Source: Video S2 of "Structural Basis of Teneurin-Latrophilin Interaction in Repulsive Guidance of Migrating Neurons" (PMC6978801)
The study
The authors solve structures of the cell-surface receptors Teneurin and Latrophilin bound together, and test what Latrophilin's binding to Teneurins and FLRTs does in embryonic mouse cortical neurons, using binding assays, cultured neurons and explants, and in utero electroporation.

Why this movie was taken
It is part of the basic description of a culture assay in which parallel nanofibers (700 nm wide) mimic the fibrillary environment of radial glia. E15.5 mouse cortical explants were placed on fibers coated with FC control protein, poly-D-lysine and laminin; no Latrophilin was added. Imaging began about 4 h after plating (the methods give 2 h for the GFP+ neurons). First movie: neurons electroporated at E13.5 with a GFP plasmid, shown in red (a related figure legend says mCherry), over a grey transmitted-light image. Second movie: brightfield; the right panel adds coloured tracks of selected neurons. The caption gives one frame every 6 min (the methods say 10 min for the GFP+ neurons); the printed clock appears to be h:min. No scale bar is visible.

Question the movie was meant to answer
How do the shape and position of cortical neurons from an explant change over time on aligned fibers?

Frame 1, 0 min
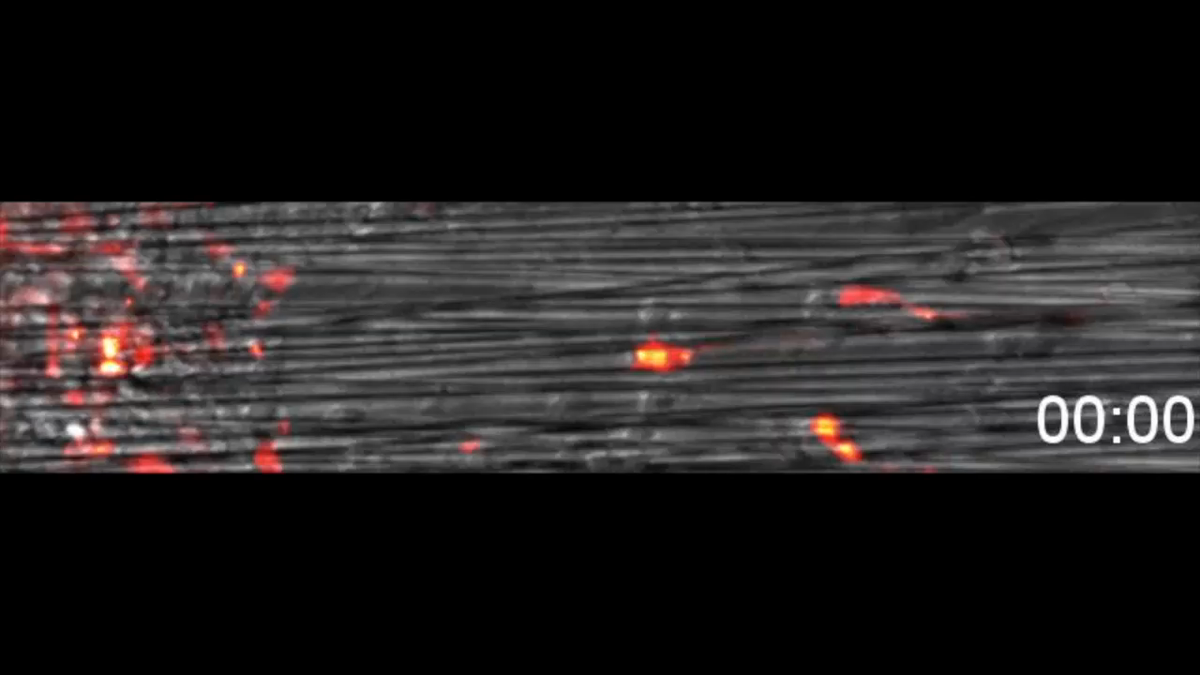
Newborn cortical neurons are leaving an embryonic explant along aligned nanofibers that stand in for radial glia. In the embryonic cortex, a migrating neuron extends a leading process along a radial glial fiber, and microtubules and actomyosin then move the nucleus and soma after it, often in steps. Here poly-D-lysine and laminin provide adhesion, laminin probably through integrins, and the fibers constrain direction. With only FC control protein and no added Latrophilin, the movie sets the baseline for how neurons change shape and position. Electroporation at E13.5 marked ventricular progenitors and their progeny, so the reporter picks out a subset of cells among many unlabelled ones.

Emigration has already begun in the hours since plating. Many labelled cells remain crowded in and around the explant edge, but a few sit well out on the fibers. One has a compact soma and a faint, thin process pointing away from the explant; another is stretched along the fibers, with a thinner extension on its outward side. Both look polarized for outward migration, though one frame cannot show movement. A third labelled pair of bright spots lies oblique to the fibers and could be two touching cells or one cell bridging neighbouring fibers.

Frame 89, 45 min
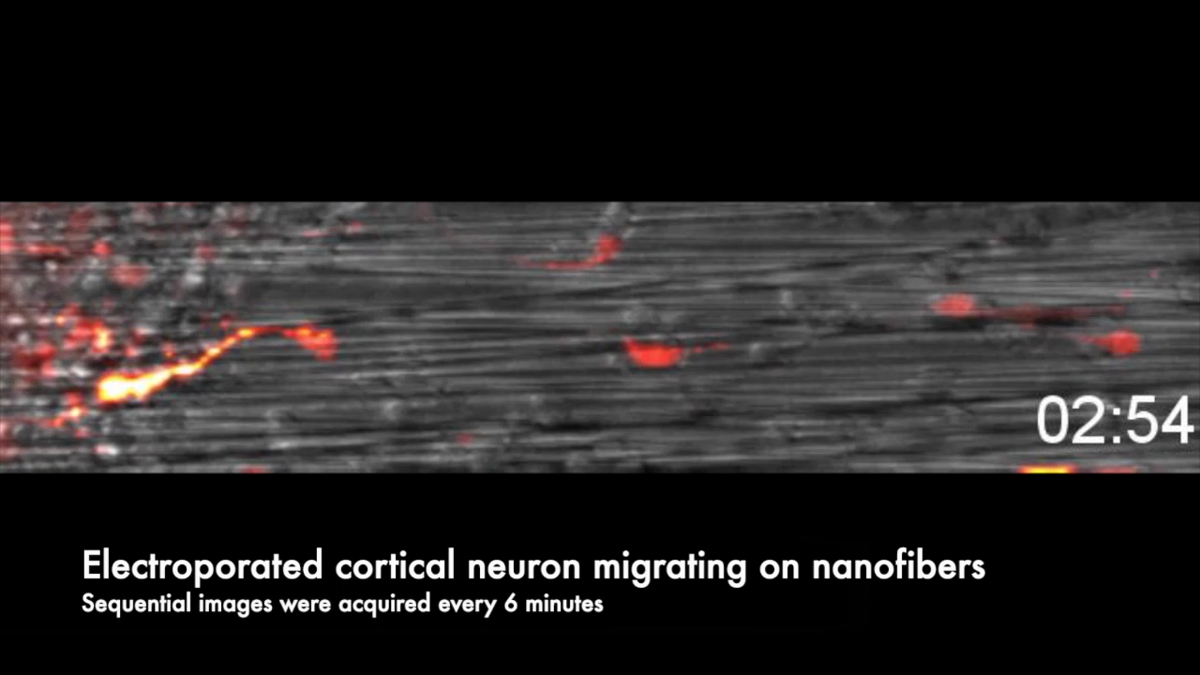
A brightly labelled neuron is leaving the explant in two phases: its leading process chooses a path, then its soma follows. By 0:48 on the clock it has sent out more than one thin branch, and at 1:24 the process is clearly forked. By 2:00 only one main branch remains, and the soma then advances, drawn out behind that branch with a thin trailing remnant. Probably one branch gained stable adhesion and microtubules while the other retracted, and actomyosin then helped move the nucleus. The surviving process runs obliquely across fibers, ending in a broad, growth cone-like tip, so the fibers bias its path without fully confining it.

Farther out, one neuron's soma jumps outward between 0:30 and 0:54, then nearly stalls behind its long leading process, consistent with saltatory migration. The mid-fiber neuron makes almost no net progress: its outward process is replaced by one pointing back toward the explant from about 0:24 to 2:24, then an outward one reappears by 2:54, suggesting that its polarity is unstable.

Two other labelled neurons come into view and move toward the explant, each behind a process pointing that way: one crosses in from the side between 2:24 and 2:54, the other arrives from farther out at 2:42–2:54. The fibers therefore carry traffic both ways.

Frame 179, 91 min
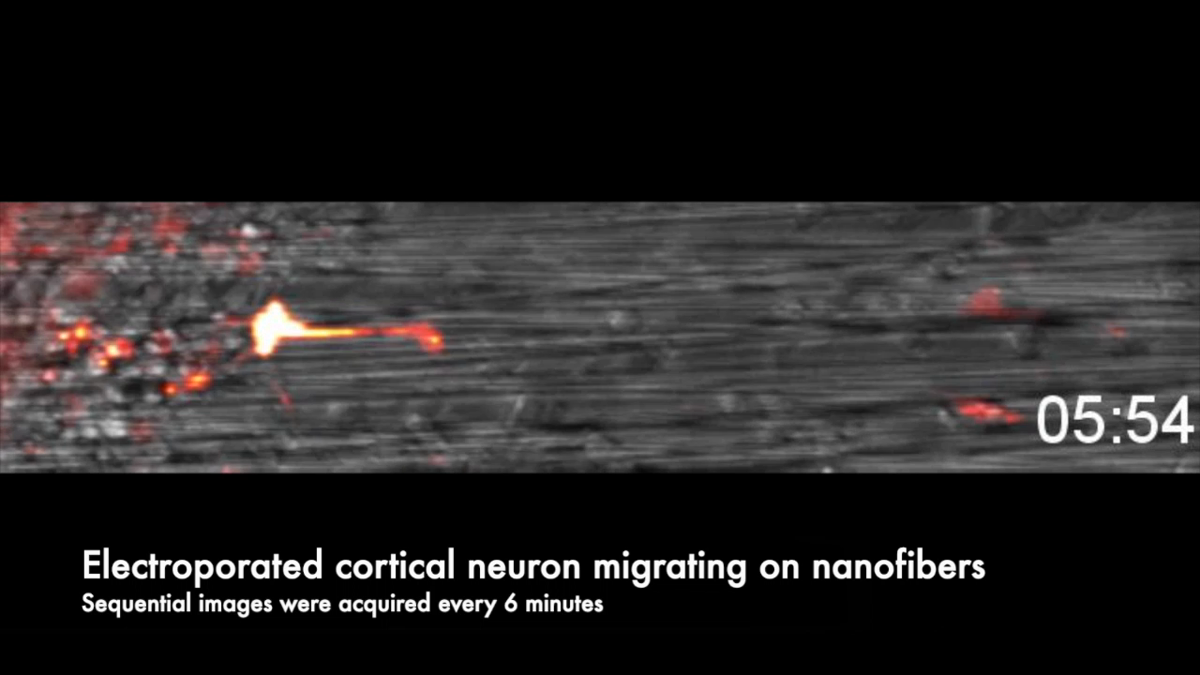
The brightly labelled neuron loses its single axis on reaching the explant border and chooses a path again. Its soma follows the old leading process, but by about 3:30 the cell is becoming multipolar, sending a branch across the fibers that by 3:54 has turned outward along another one. The soma moves into this branch by 4:24, but by 4:54 the branch has thinned and two processes extend from the opposite side. The soma then backs up, and by 5:54 one outward process along the fibers dominates, with only a faint thread where the abandoned branch ran. Probably adhesion and traction shift among competing branches, so even an occupied branch is reversible; the soma gains almost no outward distance after 3:54.

The mid-fiber neuron now advances persistently behind an outward process, so its earlier polarity instability was temporary. Its soma jumps between 2:54 and 3:24 and again between 4:24 and 4:54, with slower movement between, as in saltatory migration. The farther neuron barely advances, and its long outward process is no longer visible as a continuous thread after about 4:42.

Both neurons that had come toward the explant turn around: the one from the side moves back the way it came and leaves view by about 3:42, and the outer one withdraws outward and is gone soon after 4:06. Inward polarity was short-lived in these two cells.

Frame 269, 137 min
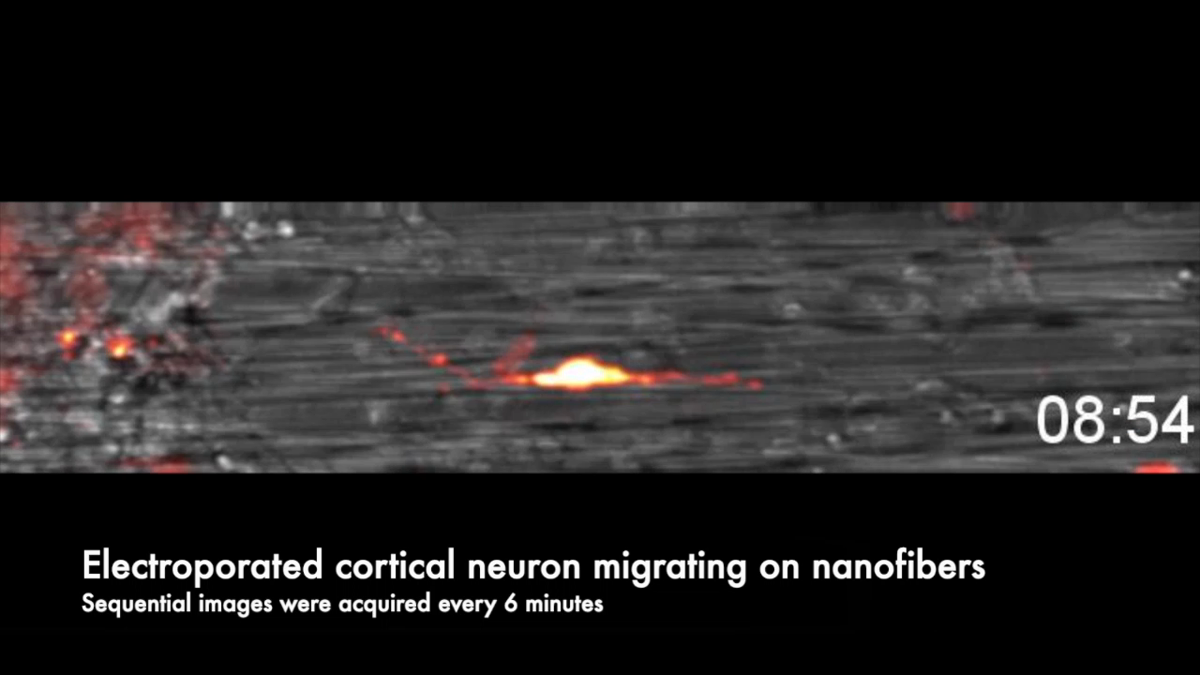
The brightly labelled neuron leaves the explant border and resumes saltatory migration, after changing direction once more. Its soma enters the outward process by 6:24, but at 6:54 that path has thinned to a faint thread and the main process crosses obliquely to neighbouring fibers. By 7:24 this process turns along them, and its tip then keeps advancing while the soma moves in steps: slowly until 7:24, faster to 7:54, in a large jump by 8:24, and hardly at all by 8:54. Probably the process must first build adhesion and a microtubule track before actomyosin and motors can bring the nucleus along. The beaded trailing process stays attached near the soma's 7:24 position, so rear detachment lags.

The mid-fiber neuron makes its fastest run yet from about 6:12 and passes out of view by 7:00, still heading outward. Two other cells use the substrate differently. A dim labelled cell travels across the fibers behind a thin process, its body crossing the bright neuron's trailing process at about 8:36. The farther neuron, with only a short process left, also turns across the fibers after 6:36 and leaves sideways near 8:54 without outward progress. The fibers thus favour an axis without enforcing it, perhaps because cells can bridge to neighbouring fibers or other cells.

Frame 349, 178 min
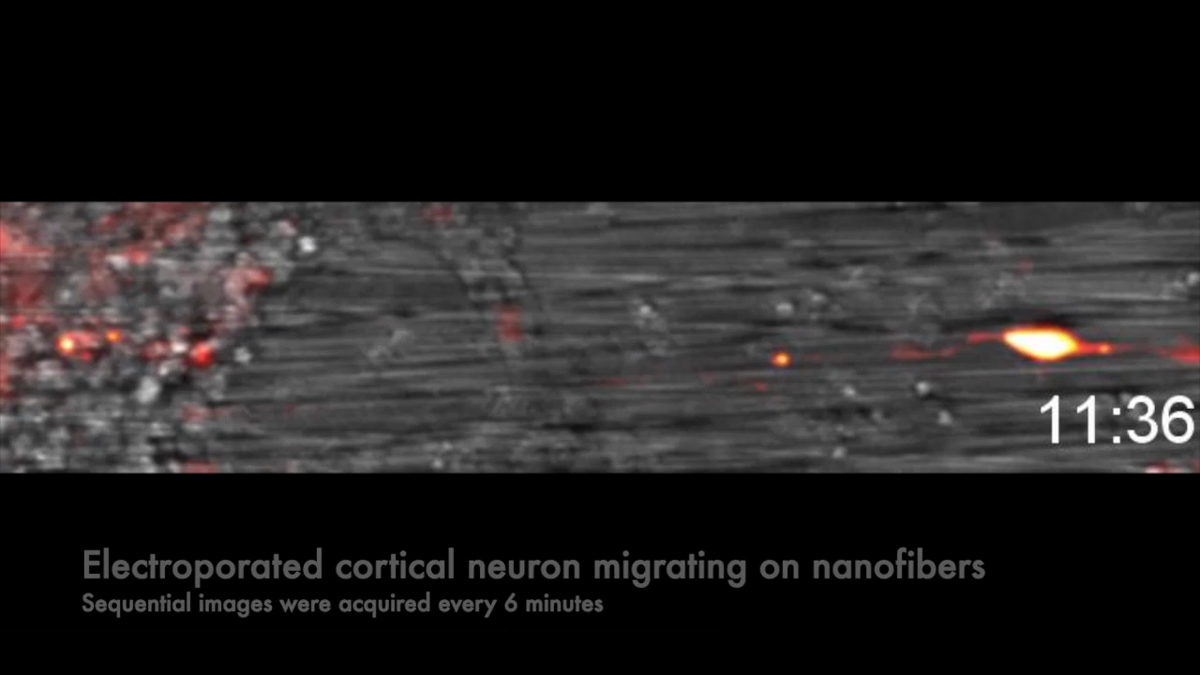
The labelled neuron now holds one outward axis and speeds up, its leading process settled and its soma advancing in uneven steps. At 9:18 the process tip is broad and forked. By 9:48 one branch dominates, crossing obliquely to nearby fibers, and a swelling has formed ahead of the soma near a short remnant branch. The soma jumps into the swelling's site between 10:06 and 10:18. In other migrating neurons such a dilation contains the centrosome and precedes entry of the nucleus [PMC5532600]; here neither organelle is labelled. The soma then slows until 10:54, while the tip pulls far ahead until 10:36 before easing as well. From 10:54 to 11:36 the soma makes a long run, covering more than half of all the ground it gains after 8:54 and shortening its lead process by 11:12. A slow phase followed by a fast one suggests that the cell first secures its front and then releases or pulls the nucleus and rear.

The rear thins into beads, one of which stays near the soma's 10:36 position, suggesting that stretched adhesions leave membrane behind.

The dim cell that crossed behind it stays oblique to the fibers near the crossing point and gains almost no ground, so the bright neuron's run reflects its own state rather than movement shared by nearby cells.

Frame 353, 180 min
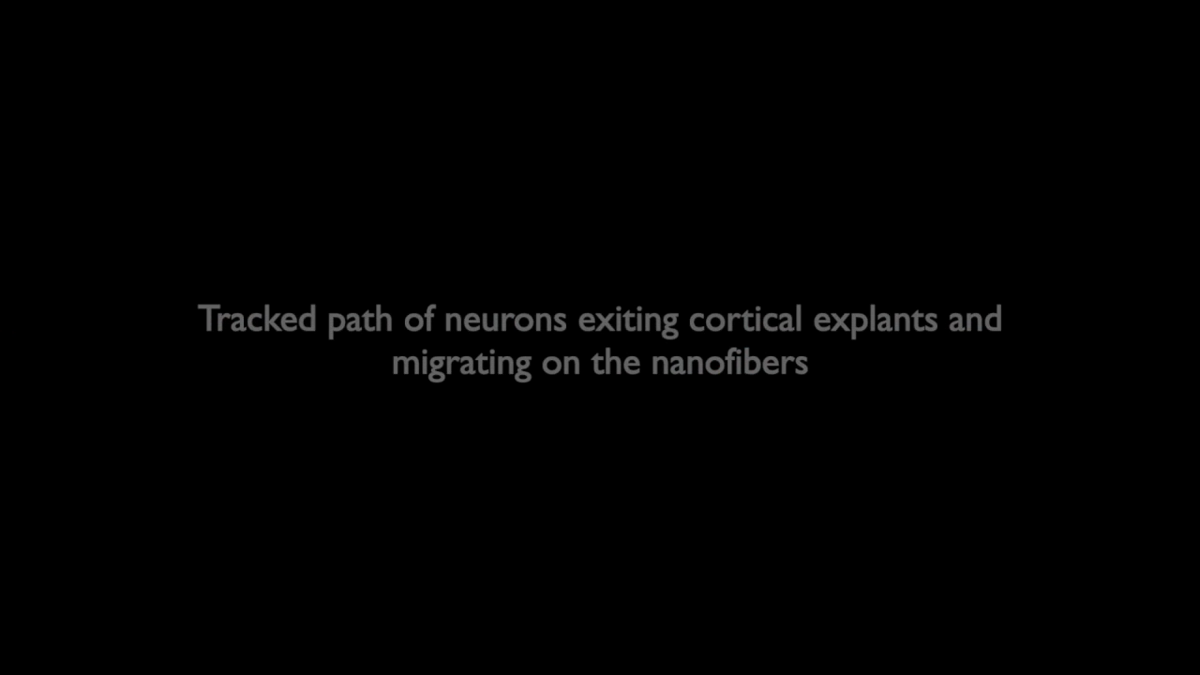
No neurons are visible in this title frame, so the system shows no new behaviour and the labelled neuron's fate after 11:36 is unknown. At that last view it was still polarized outward, with its process ahead of the soma and thin, beaded remnants behind, while many labelled cells remained in the explant. After nearly twelve hours, then, permissive fibers had not drawn all labelled cells out. Those left behind could be less mature, held by neighbours, or not neurons at all, since electroporated progenitors can keep the reporter too.

The next sequence follows neurons leaving explants by tracked paths. It can show whether outward bias, pauses and reversals are common among migrating cells or peculiar to the few labelled ones. Tracks report position, so they will probably say less about the branch choice that preceded this neuron's turns.

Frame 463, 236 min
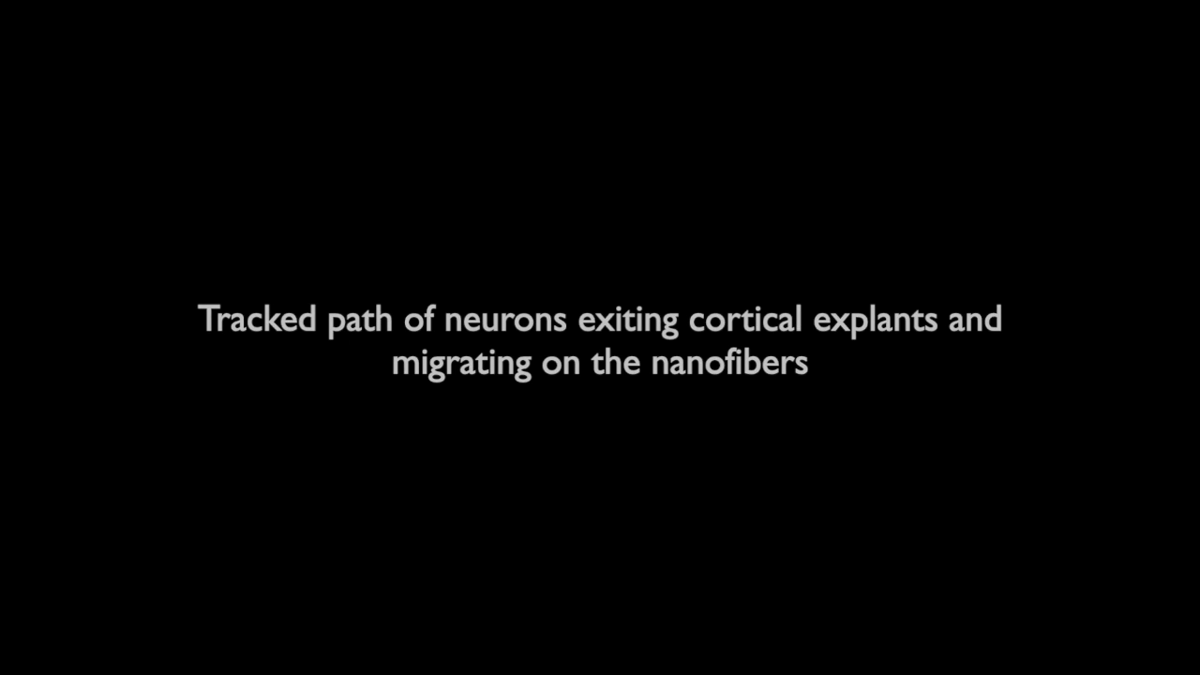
No neurons are visible while the title card stays up, so this interval shows no migration, pausing or turning. The minutes in the frame labels are not culture time here, and the next sequence is a separate brightfield recording, so its neurons should not be read as later stages of the labelled cells.

Brightfield does not depend on the reporter, so it can include neurons that the E13.5 electroporation missed, probably born at various times. If saltatory migration is common among them, soma tracks should alternate short advances with pauses, and failed path choices should appear as reversals or sideways shifts. Because the tracked neurons were selected, though, their paths can show how migrating cells behave but not what fraction of explant cells leaves.

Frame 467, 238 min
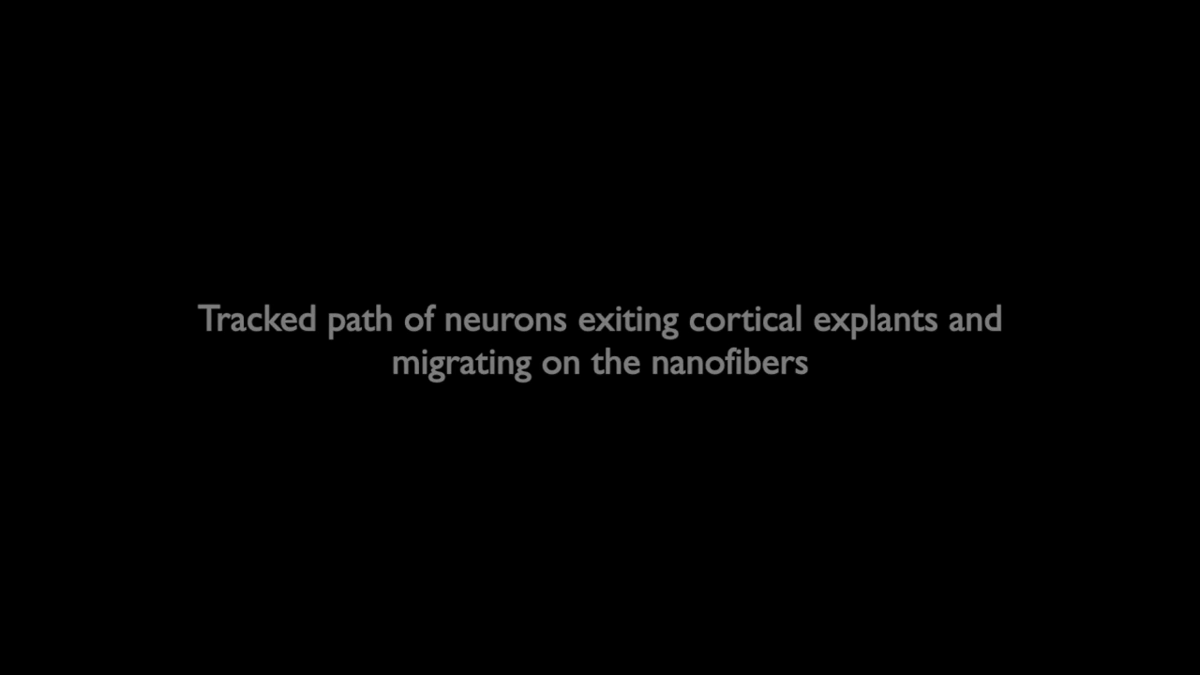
No neurons are in view while the title card fades, so this interval adds nothing about how they migrate, and the account of the labelled cells stands as it was at 11:36.

One caution applies to the tracks about to appear. A neuron's soma and leading process moved on different schedules in the first recording: the process tip could advance while the soma paused, and the soma could enter a branch and then back out. If the tracks follow somata, as is likely in brightfield where thin processes are hard to see, a flat stretch of track need not mean an inactive cell. The neuron could be extending or choosing among processes during that time, and only its nuclear translocation would register as displacement.

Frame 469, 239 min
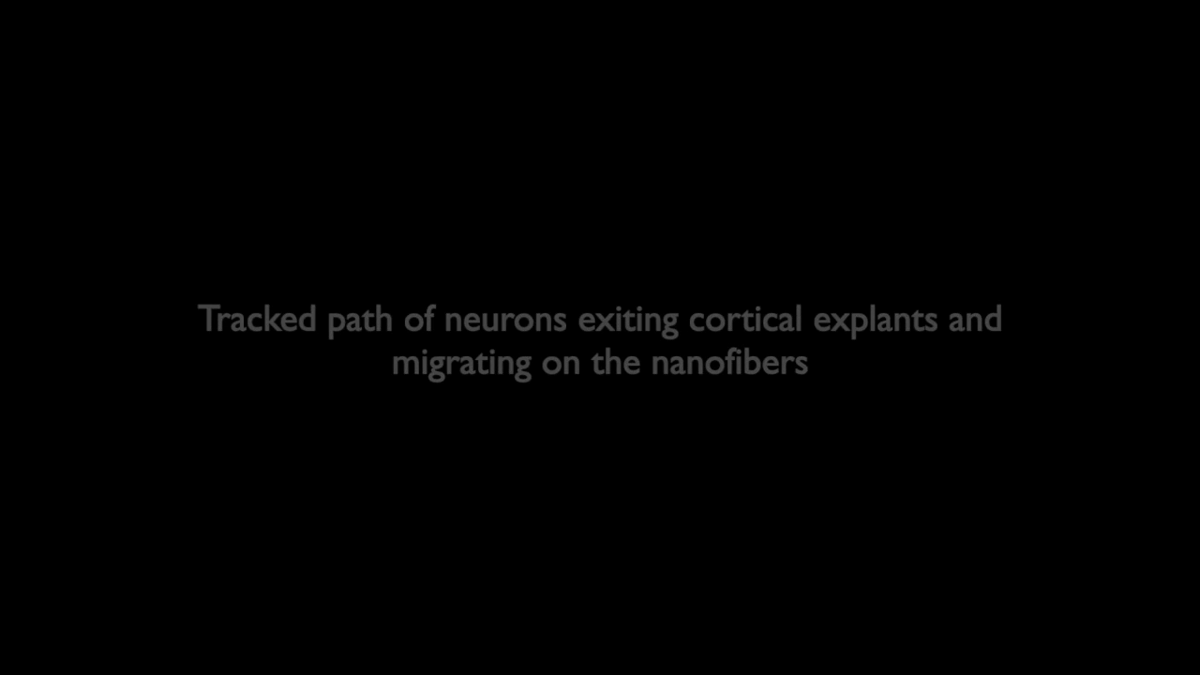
No neurons can be seen as the title card fades further, so this interval shows no migration and changes nothing in the account of the labelled cells.

One question the tracked neurons may help settle is where their outward direction comes from. A uniformly coated fiber offers a cell an axis but no preferred end, and the labelled mid-fiber neuron did point its process both ways before advancing. Outward bias would therefore have to come from elsewhere, probably from crowding at the explant, contact with other cells, or the polarity a neuron already had when it left. If tracked neurons reverse more often once they are far from the explant, that would favour a local influence from the explant; if they keep going outward, a lasting internal polarity becomes more likely.

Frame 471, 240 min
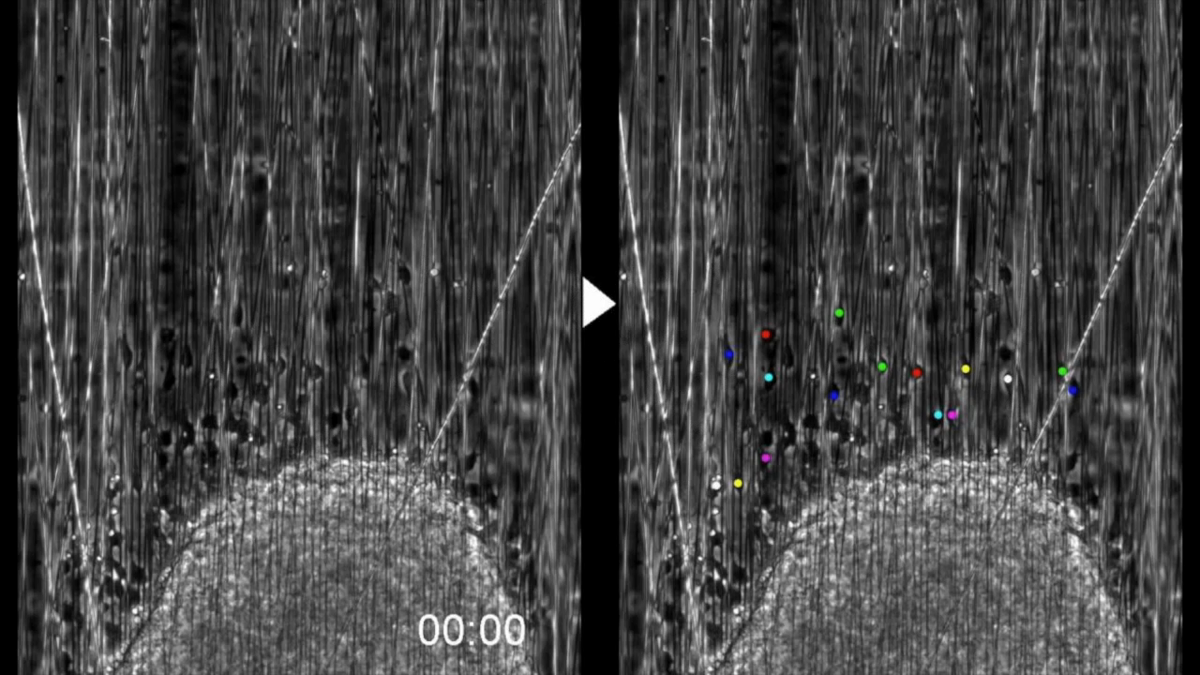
Many cortical cells have already left this second explant when its clock starts at 00:00, about 4 h after plating, so early emigration is not peculiar to electroporated cells. Dark, rounded or elongated somata crowd the fibers just beyond the dense tissue and thin out with distance, as expected if cells leave over time and move at different speeds. A single frame cannot exclude that some were shed during plating, or that some are not neurons.

The roughly sixteen marked cells all lie outside the explant, mostly beyond the crowded margin. Unless others are added later, their tracks will show migration on fibers rather than the escape from tissue, which probably requires loosening contacts with neighbours. Their varied starting distances do suit the question of whether outward bias fades away from the explant. Thin leading processes are hard to distinguish from fibers here, so which way most of these cells are polarized cannot yet be read.

